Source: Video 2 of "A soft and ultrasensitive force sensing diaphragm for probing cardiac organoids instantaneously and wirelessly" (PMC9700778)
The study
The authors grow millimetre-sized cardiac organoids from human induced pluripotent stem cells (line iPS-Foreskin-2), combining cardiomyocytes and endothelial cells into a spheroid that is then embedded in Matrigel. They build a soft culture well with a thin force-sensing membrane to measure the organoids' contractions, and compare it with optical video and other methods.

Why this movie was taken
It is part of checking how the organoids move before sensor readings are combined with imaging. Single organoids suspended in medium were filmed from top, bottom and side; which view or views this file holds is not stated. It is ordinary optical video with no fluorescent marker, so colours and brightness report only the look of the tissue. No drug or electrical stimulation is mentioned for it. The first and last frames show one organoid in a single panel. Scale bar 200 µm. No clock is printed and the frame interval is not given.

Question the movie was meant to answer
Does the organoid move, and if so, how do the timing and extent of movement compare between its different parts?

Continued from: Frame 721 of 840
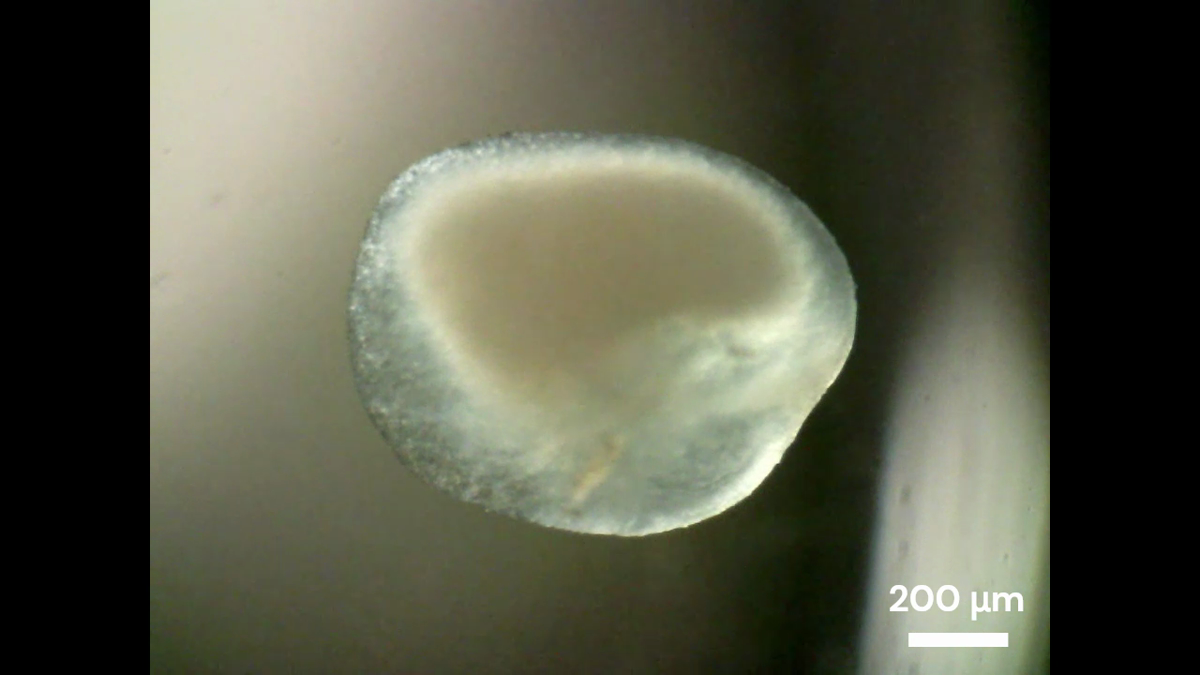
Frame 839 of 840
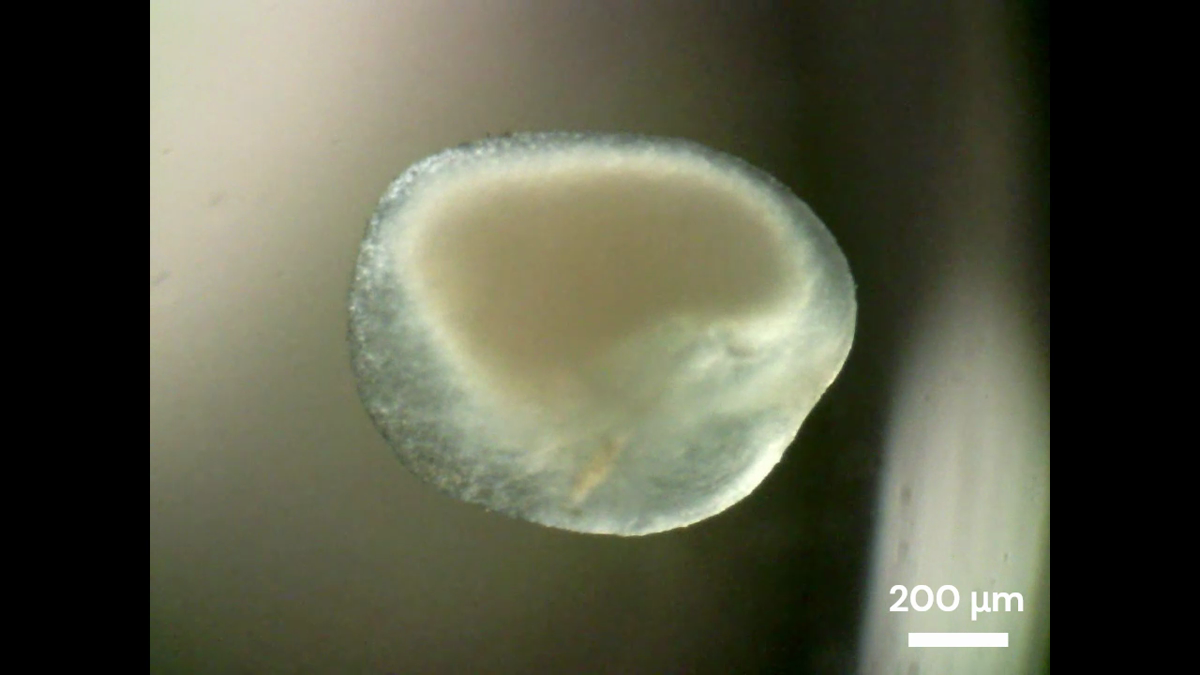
The organoid is still beating at full amplitude at the end of the movie, and the last beat is beginning to relax. The shoulder was pulled in by about 12 µm and the notch's hollow pushed out by about 10 µm. The hollow has now recoiled about halfway while the shoulder is still almost fully drawn in. The movement is as large as at the start, and the resting shape just before this beat matches the early one to within a micrometre.

Spontaneously active cardiomyocytes probably drive these beats throughout, with tissue and matrix behaving largely elastically. The movie's question can be answered for motion: every part that can be followed moves, by different amounts and in different directions, starting nearly together, with the notch side returning about a frame ahead of the granular flank. Whether that lead reflects earlier relaxation of muscle or passive recoil cannot be decided without calcium or voltage imaging.

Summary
This human cardiac organoid beats without described stimulation. Cardiomyocytes probably pace themselves: calcium release starts myosin-driven shortening, then calcium reuptake and elastic recoil restore the shape. It is probably contracted at frames 1–5, relaxes by about frame 13, rests until frame 17 and contracts again at frames 18–20. One beat takes about 16.6 frames, or about 50 beats in all. The real rate is unknown because no frame interval is given.

In contraction the cell-rich end shortens by about 20 µm, a little over 2%, between the granular flank and the shoulder of the rim on the notch side. The notch margin is not pulled in but bulges outward, by about 10 µm in its hollow, as if soft tissue were squeezed into the lobe. The contraction takes about 3 frames and the return about 4–5. Amplitude is the same in the first and last ten beats, and the resting shape changes by less than a micrometre, so tissue and matrix deform reversibly. Calling the brief displaced state the contraction is an inference from its abrupt start, slower return and the longer rest between strokes.

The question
The organoid moves, and all the parts that can be followed move at one rhythm. The shoulder and upper granular flank move most, about 13 µm; the hollow by the notch about 10 µm; the crease and nearby edge of the dense mass 8–9 µm; the lobe's lower rim and the strand about 6 µm; and the far side of the mass 3–4 µm. Compare frames 17 and 21. Most parts start within about half a frame of each other, though the lower rim on the granular side follows by nearly a frame. The notch side reaches half-return about one frame before the granular flank. The motion is thus synchronous in onset but not identical in its return. One view misses motion along the line of sight, and slight rocking contributes, though it cannot explain most of the shape change.

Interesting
First, the rhythm is very regular, with every interval between about 16 and 18 frames and no pause or missed beat. This could mean one dominant pacemaker group entrains its neighbours. The regularity is measured and no repeated stretch of film was found; the cause is a guess. Voltage imaging with gap-junction blockade would test it.

Second, neighbouring margins move in opposite directions: the shoulder goes in while the notch goes out. The lobe may be soft, muscle-poor tissue inflated by a squeeze from the dense end, or its own muscle may relax or stretch out of step. The opposite motion is clear, its cause is not. Strain mapping from several views, followed by troponin and endothelial staining and local stiffness measurements in the same organoid, could separate these.

Third, the notch side recoils about a frame ahead of the granular flank, beat after beat. It could have shorter calcium transients, less muscle, or simply less drag. The lead is measured, the explanations are guesses. Calcium imaging faster than this movie, together with the motion, would distinguish them. The interior of the dense mass has too little texture to follow, so only its edges show that it takes part.

